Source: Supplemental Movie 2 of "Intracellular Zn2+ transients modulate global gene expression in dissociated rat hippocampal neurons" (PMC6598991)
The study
The authors grow dissociated hippocampal neurons from embryonic day 18 rats, measure zinc ions (Zn2+) inside them with fluorescent sensors at rest and on stimulation, look for zinc in synaptic vesicles, and sequence RNA after brief stimulation with or without added zinc.

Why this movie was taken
It belongs to the tests of whether available dyes can show zinc in synaptic vesicles. The live culture is loaded with SpiroZin2, a small-molecule fluorescent zinc dye that others had reported as specific for vesicles. One grayscale panel shows the dye signal; brighter means more dye fluorescence. No genetic label is mentioned, and no treatment or stimulation is stated for this movie. The culture age, dye dose, microscope settings and frame interval are not given for it, and no clock is printed. There are 22 frames. Scale bar 10 µm.

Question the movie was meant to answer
Where in the neurons is the SpiroZin2 signal found, and how does it behave over time?

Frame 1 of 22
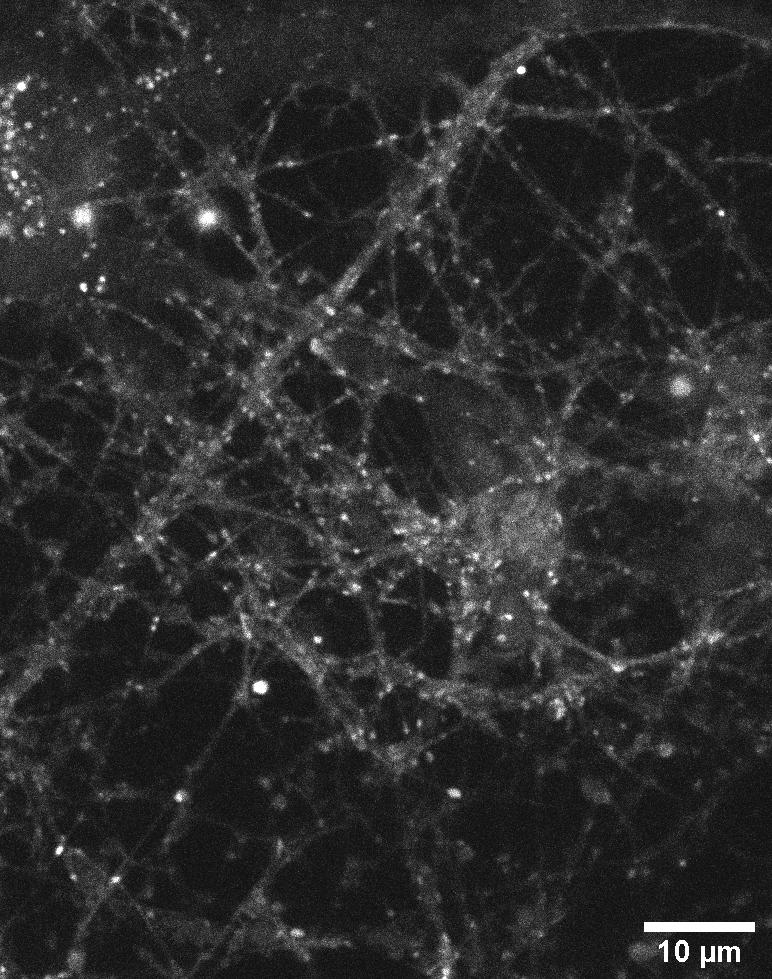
These hippocampal neurons have grown into a dense network, with cell bodies sending out thick dendrites and fine axons that cross and run along one another. In the intact brain, the transporter ZnT3 loads Zn2+ into synaptic vesicles of some glutamatergic neurons, notably mossy fibres, and those vesicles gather at presynaptic boutons. Neurons also keep zinc in lysosomes and other acidic endosomal compartments, which motors carry along microtubules. The movie therefore probes which compartment SpiroZin2 reports: vesicle pools should mostly stay at boutons, whereas lysosomes and transport carriers should often travel, though some pause for long periods.

At this moment the dye marks many small puncta along the neurites and around the cell body near the centre, over a dimmer haze that fills cytoplasm or coats membranes. Puncta line the broad process, probably a dendrite or a neurite bundle, and dot thin, axon-like branches. A cell at the upper left edge holds a crowd of bright, round granules within its body, where synaptic vesicles would not normally cluster, so these are probably lysosomes or late endosomes. The few micron-sized bright spheres could be swollen organelles, debris or dye aggregates. One frame cannot separate boutons from moving organelles, nor zinc-bound dye from dye simply trapped in acidic compartments.

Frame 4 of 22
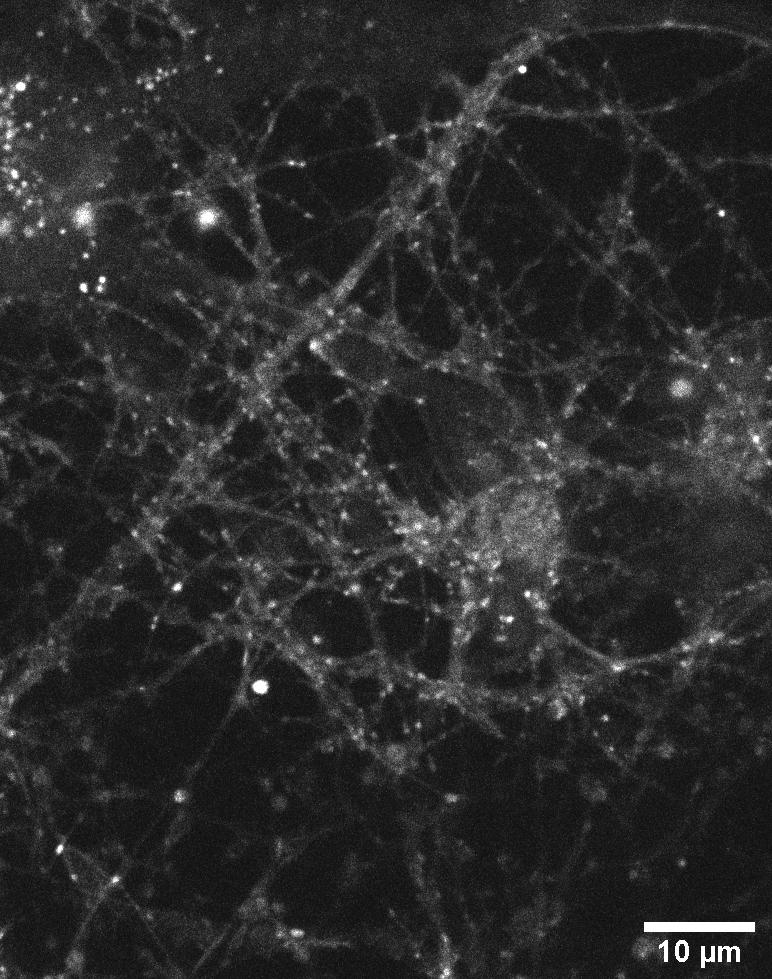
The neurons hold most of their SpiroZin2-marked organelles in place while at least one appears to travel. To the left of the central cell body, a bright, elongated punctum leaves its starting position early in the interval, and a similar one appears about 4 µm away, then barely moves. If they are the same organelle, this is a run followed by a pause, as expected of a lysosome, endosome or transport carrier driven along microtubules by kinesin or dynein. Its stretched shape at the start may be smear from motion during the scan. The missing frame interval rules out a speed.

Most granules in the upper-left cell and many neurite puncta keep their positions. They could be docked organelles or bouton vesicle pools, so stillness alone does not establish synaptic zinc. Below the central cell body, two granules that at first can hardly be told apart come to lie about 0.7 µm apart, as loosely held organelles would. Some puncta in the lower network dim, but a slight focus change could explain this, so it is not evidence of zinc release.

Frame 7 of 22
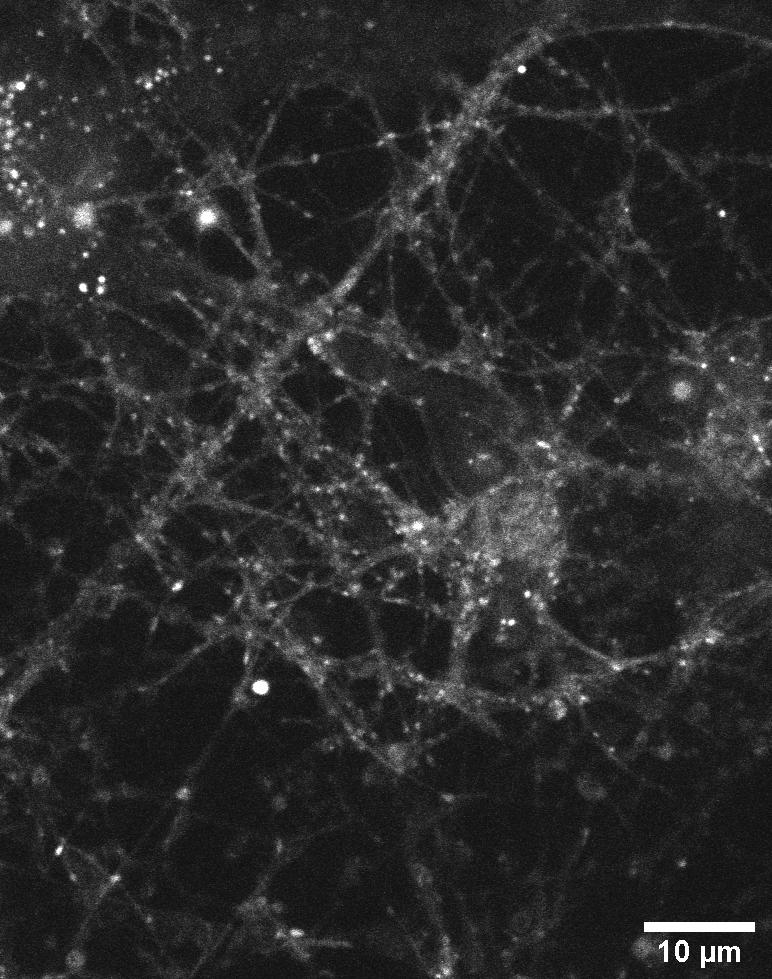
The neurons move some SpiroZin2-marked organelles in short steps while most stay anchored. On a thin, axon-like branch near the upper-left cell, an elongated punctum gives way to one nearly 2 µm along the branch, toward the thick process. It appears within one frame and then changes position only slightly. If this is the same organelle, a brief motor-driven run and a pause fit an endosome, lysosome or transport carrier better than a vesicle pool fixed at a bouton, although small vesicle packets can also travel between boutons.

The paired granules below the central cell body keep rearranging by less than a micron, closing up and then separating again. That suggests loosely tethered organelles, probably endolysosomal, jostling in the cytoplasm. Two puncta brighten gradually in place: one beside the cell body, and a granule next to the bright cluster where a thinner branch meets the thick process. Organelle clustering, more zinc or dye, or a focus shift could explain it. Nothing here indicates synchronous zinc release.

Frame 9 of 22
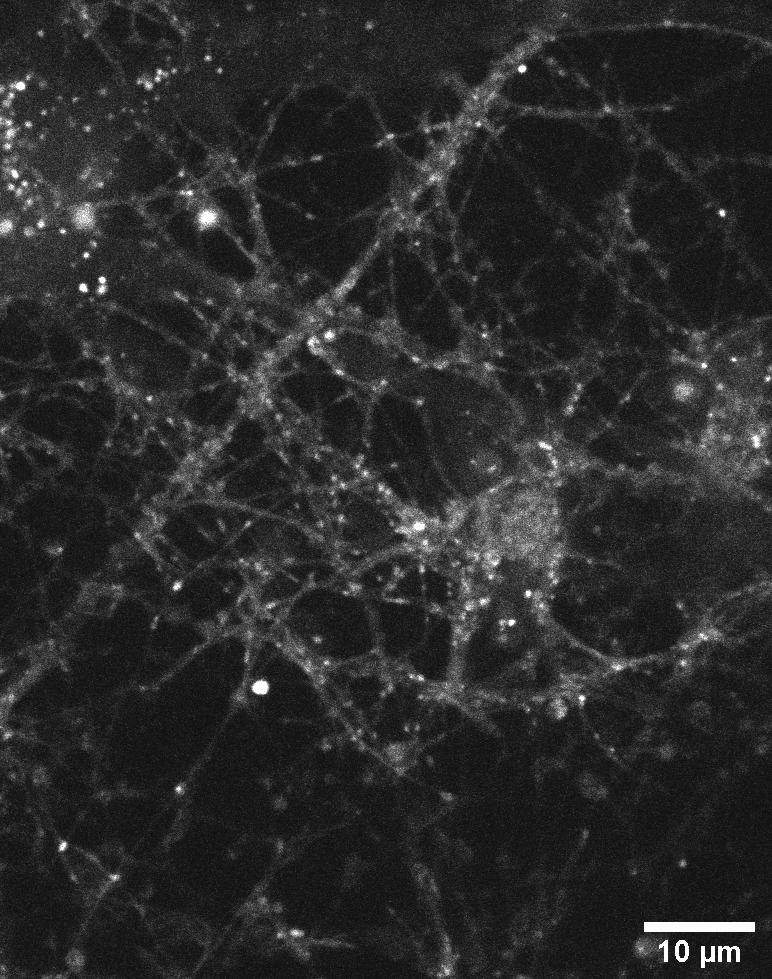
The neurons keep most SpiroZin2-marked organelles anchored while a few gain signal where they sit. Where a thinner branch meets the thick process, the granule beside the existing bright cluster goes on brightening, about 1.5 µm from its neighbour, without having travelled in. A punctum on a neurite below and to the right of the cell body, faint in earlier frames, also strengthens and stays put. Brightening in place could mean that an organelle is gathering zinc or dye, that small organelles are joining it, or that it is coming into focus.

At the upper right edge of the central cell body, by contrast, a short curved row of signal strengthens within one frame below an elongated punctum. A motor-driven organelle could have entered there, but no path is visible.

The paired granules below the cell body keep jostling, the left one dimming and splitting, which supports loosely tethered, probably endolysosomal organelles. The crowded granules of the upper-left cell largely hold position. No network-wide loss of signal suggests zinc release, and the stationary puncta still cannot be assigned to synaptic vesicles.

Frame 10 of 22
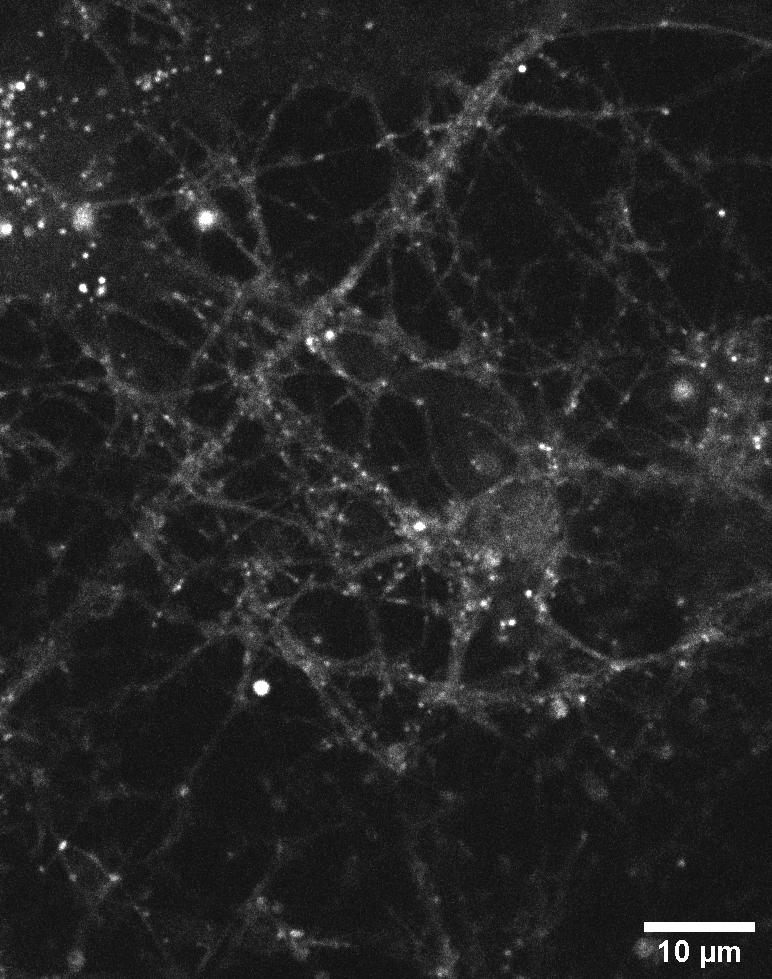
The neurons keep most SpiroZin2-marked organelles anchored, and no punctum makes a clear long run in this interval. The haze falls by roughly a third in a single step over both the central and upper-left cells, and by about a quarter along the thick process. The brighter puncta on average hold, some gaining and others fading. A loss that strikes every cell at once yet spares so many granules suggests that a focus shift, a break in the recording or changed imaging settings altered how much diffuse dye is collected; it is poor evidence for zinc release.

At the upper right edge of the central cell body, the curved row contracts to a spot at its lower end, which remains bright, as if an organelle had paused there. The elongated punctum above it now resolves into two adjoining spots, probably neighbouring organelles shifting slightly. The granule that brightened where the thinner branch meets the thick process also persists, as a docked organelle would.

Below the cell body, the left granule of the pair brightens again beside its partner. Its recovery suggests that an intact organelle moved or turned within the focal plane rather than losing its contents. Such jostling fits endolysosomes, but the stationary neurite puncta remain unassigned.

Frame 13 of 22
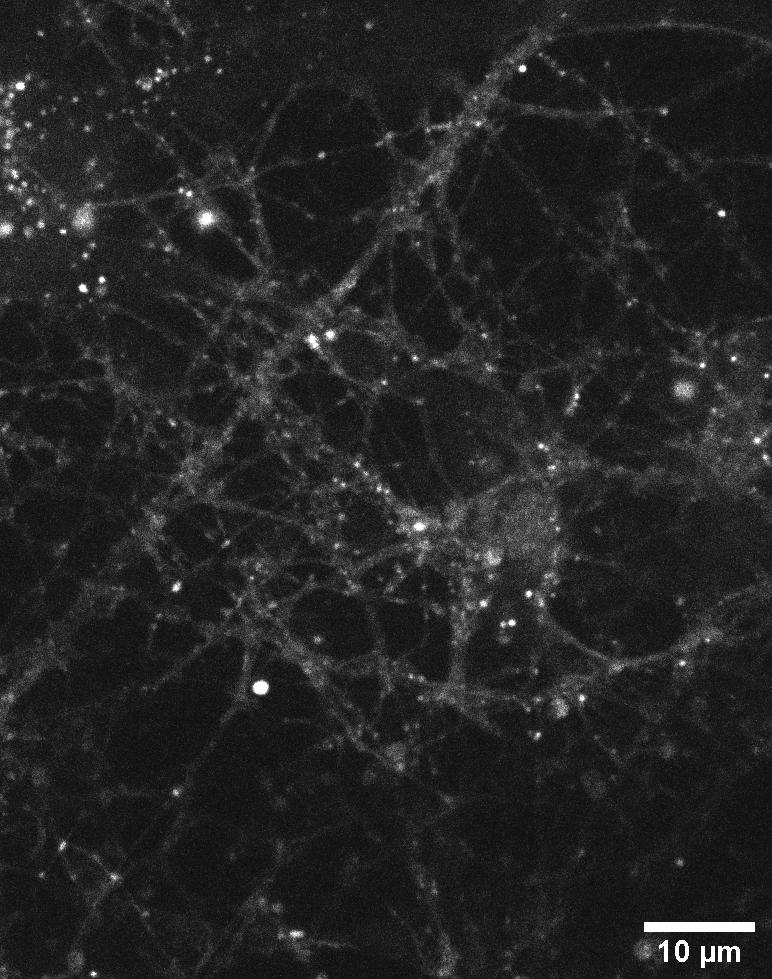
The neurons keep most SpiroZin2-marked organelles in place, but one appears to make a run. A bright punctum enters at the lower edge of the field and lies about 3 µm further along that edge one frame later. If it is one organelle, motors probably carry it, as they would an endolysosome or transport carrier. Below and to the right of the cell body another punctum becomes bright, with no visible path.

Elsewhere the movement is local. Where the thinner branch meets the thick process, the older cluster changes from several small spots to a compact, elongated body, while the granule that brightened beside it stays put. Organelles in the cluster probably shuffle within a confined pocket, close to one another but not necessarily fusing; the granule still behaves as if docked.

At the upper right edge of the central cell body, one of the two adjoining spots dims beside its partner, while the spot about 2 µm below holds its place and brightness. Unequal focus or a slight turn of the organelles could explain this without a run.

The beaded row of puncta leading to the cell body barely moves, as bouton vesicle pools or paused lysosomes both would. The haze now dims only slowly, so bleaching or focus drift is likelier than coordinated zinc release.

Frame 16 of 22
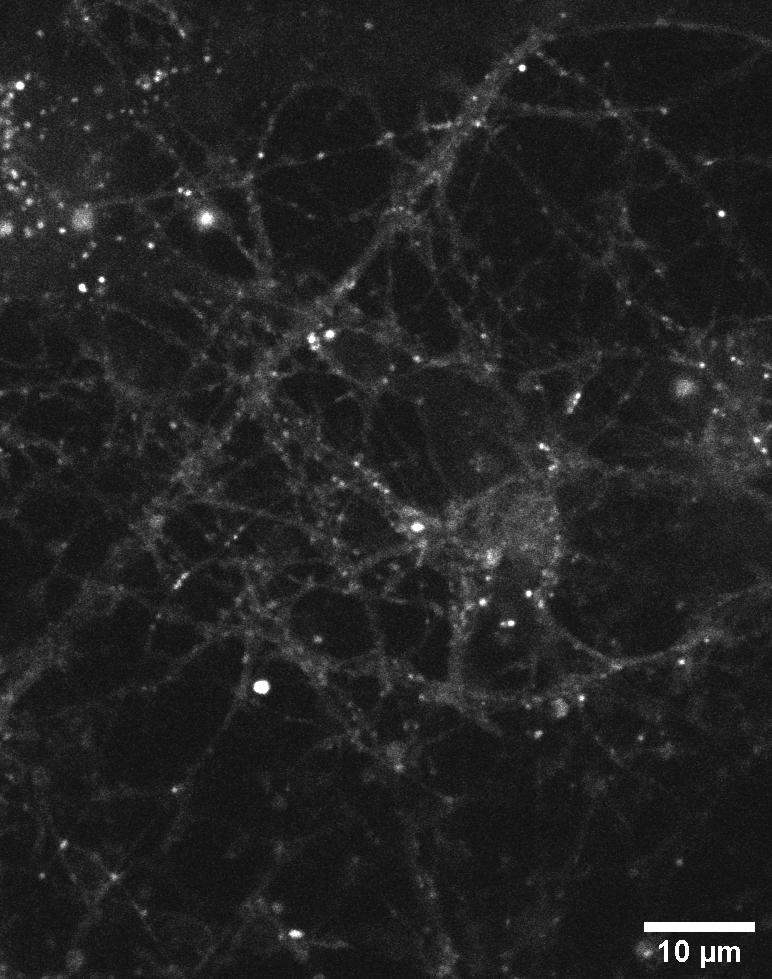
The neurons move a few SpiroZin2-marked organelles along their neurites, while most stay put. On the thin, looping branch between the upper-left cell and the thick process, a punctum becomes clear late in the interval and then lies about 2 µm further along, toward a branch crossing. If it is one organelle, motors are probably carrying it along microtubules; branch polarity is unknown, so kinesin and dynein cannot be told apart. The punctum at the lower edge of the field advances in the same direction as before by nearly 1 µm per frame for two frames, then leaves view. Below the upper-left cell, a punctum becomes bright within one frame and then stays still, as an organelle pausing after a run would, although its path is not clear.

To the left of the central cell body, the bright punctum that had paused stretches abruptly into a short row about 1.5 µm long, which persists in the next frame. Because the row lasts, scan smear is less likely than a cluster pulling apart or a tubular organelle extending, both typical of endolysosomal compartments.

Where the thinner branch meets the thick process, the compact body again resolves into separate spots, so its organelles had probably crowded together without fusing. The anchored puncta remain unassigned, and there is no synchronous loss of signal.

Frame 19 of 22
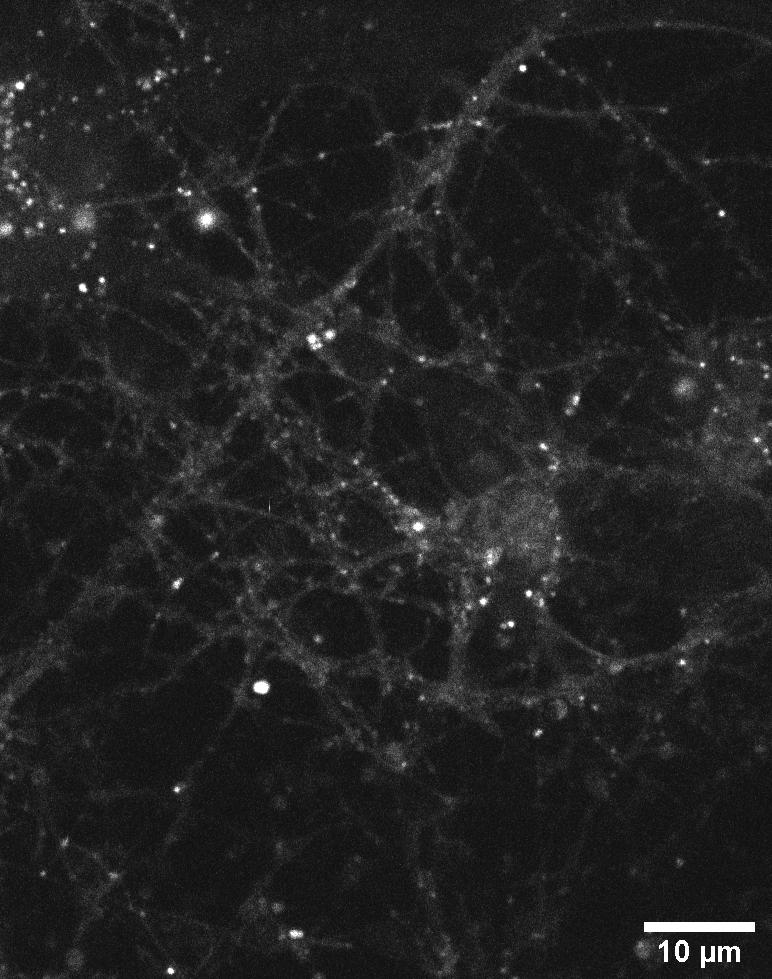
The neurons are still transporting individual SpiroZin2-marked organelles, and one now makes the clearest directed run so far. The punctum on the thin, looping branch near the upper-left cell continues past the branch crossing, advancing in each frame and covering about 3 µm without reversing, with a shorter last step. If it is a single organelle, motors are probably carrying it along microtubules. That suits an endosome, lysosome or transport carrier better than a bouton-anchored vesicle pool, though a mobile vesicle packet remains possible.

To the left of the central cell body, the short row draws back within one frame into a single punctum, which afterwards lengthens only slightly. The earlier stretching was therefore reversible: a loosely linked cluster regathering or a tubule retracting could explain it, rather than lasting separation.

A bright punctum also appears at the lower edge of the field and pauses there. It lies about 5 µm beyond where the travelling punctum was last seen, in the direction it had been heading, so it is probably the same organelle back in view. Most other puncta remain anchored, including those where the thinner branch meets the thick process, with no coordinated loss of signal to suggest zinc release.

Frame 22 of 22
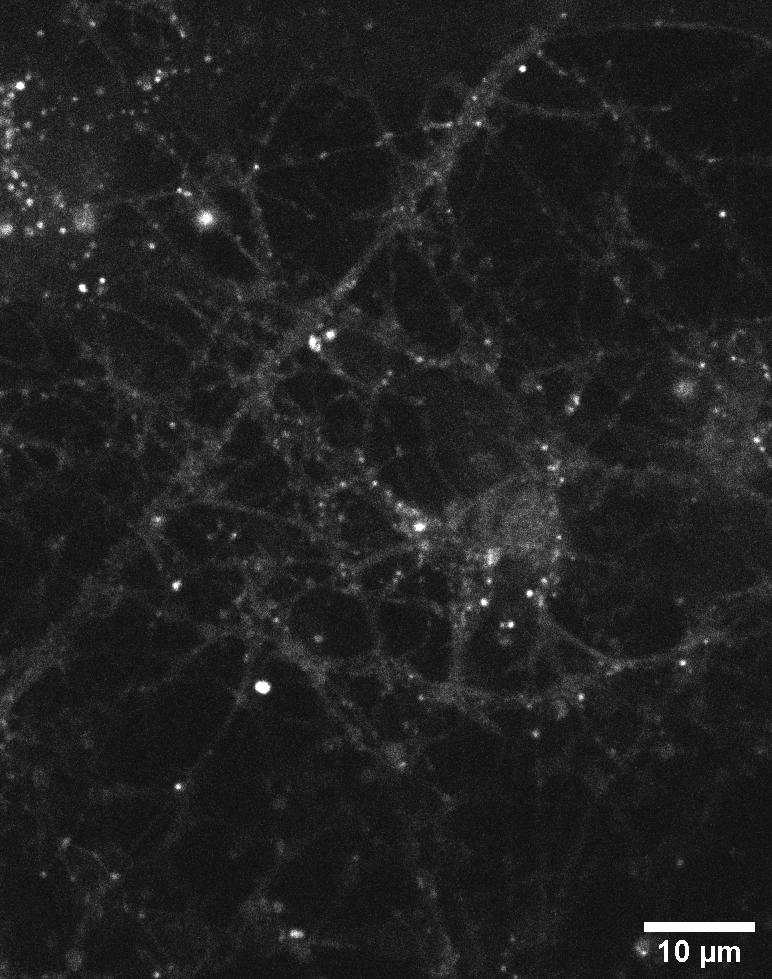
The neurons keep carrying a few SpiroZin2-marked organelles while most stay anchored to the end, and the travelling ones now turn back. The punctum on the looping branch near the upper-left cell reverses and retraces about 2 µm, back through the branch crossing, in shortening steps. The bright punctum at the lower edge of the field also moves back, about 1 µm in one frame, then largely halts and dims, perhaps from leaving focus. Such reversals could come from opposing motors on one cargo. Late endosomes in dendrites move about equally in both directions [PMC10035078], but synaptic vesicles also travel both ways along axons in bouts of about 1 µm [PMC7578807], so reversal alone does not identify the organelle. Where the thinner branch meets the thick process, the separate spots crowd into an elongated body and begin to part again, consistent with confined, repeatedly regrouping organelles.

Across the movie, the dye marks cell-body granules and travelling neurite organelles as well as stationary puncta. That argues against labelling restricted to bouton vesicle pools and suggests a substantial endolysosomal share. Some stationary puncta could still be synaptic vesicles, but without a presynaptic marker or zinc chelation, neither their identity nor their zinc dependence is established. No coordinated signal loss in the bright puncta indicates zinc release.

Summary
Neurons keep zinc in endolysosomes and, in some glutamatergic cells, in synaptic vesicles; motors carry many endolysosomes along microtubules. From frame 1, SpiroZin2 marked puncta along neurites, granules around the central cell body and crowded granules in the upper-left cell, over a diffuse haze. No interval is given, so times are frame numbers. Between frames 1 and 2, an elongated punctum left of the central cell body apparently travelled about 4 µm and paused. It stretched into a short row in frames 15–16 and was a single body again from frame 17. At the junction of a thinner branch with the thick process, a granule brightened gradually in place over frames 1–10 and then held, while the older cluster beside it kept regrouping. Paired granules below the cell body jostled without parting. A punctum on the looping branch probably moved more than 5 µm during frames 15–19, then reversed and retraced about 2 µm by frame 22. Another appeared to run along the lower edge of the field from frame 12, was out of view in frame 16, and after frame 19 also turned back; identity between frames is uncertain for both. Most puncta stayed anchored: about two thirds of those in frame 1 still had a counterpart within 0.5 µm in frame 22, against a tenth expected by chance.

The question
The movie answers this partly. It shows where the signal lies: in neurite puncta, perinuclear granules and the granule-filled upper-left cell, plus diffuse haze (frames 1, 7 and 22). It also shows behaviour: most bright puncta stay put, some jostle or regroup (frames 10, 16 and 22), and a few appear to travel, two of them reversing (frames 1–4 and 12–22). Granules in cell bodies and mobile organelles argue against labelling restricted to synaptic vesicles and fit a substantial endolysosomal share. In mammary cells, SpiroZin2 co-localised strongly with the lysosomal protein LAMP1 and poorly with a secretory-vesicle marker [PMC6177427]. The movie cannot identify the stationary puncta as boutons or paused organelles, because it has no presynaptic or lysosomal marker. It also cannot show that the signal depends on zinc without chelation.

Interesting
The haze stays nearly level to frame 9, drops by a quarter to a third in one step at frame 10, then declines slowly to about half its starting level. The typical punctum also fades, but about three in ten keep or gain brightness. Gradual bleaching alone would not make the step; a focus shift, a break in recording or changed settings could, and dye may also be redistributing into organelles. I am confident of the step, not its cause. Recorded focus and light dose would test the imaging explanations, and chelating zinc with TPEN would show how much of the signal is zinc-bound. Bafilomycin would be harder to read, because it also lowered lysosomal zinc in mammary cells [PMC6177427].

The punctum left of the central cell body stretches into a row and becomes compact again (frames 14–17). This could be a tubulating endolysosome, or tethered organelles pulled by opposing motors. I am fairly sure the change is real. Faster super-resolution imaging with LAMP1 and microtubule labels, plus dynein inhibition, could test it.

The upper-left cell holds far more bright granules than the central neuron in this plane. It might be an astrocyte or a stressed neuron with expanded lysosomes; its identity is a guess. Staining for GFAP, MAP2 and LAMP1 after imaging, with z-stacks, would show whether non-neuronal lysosomes take up the dye.

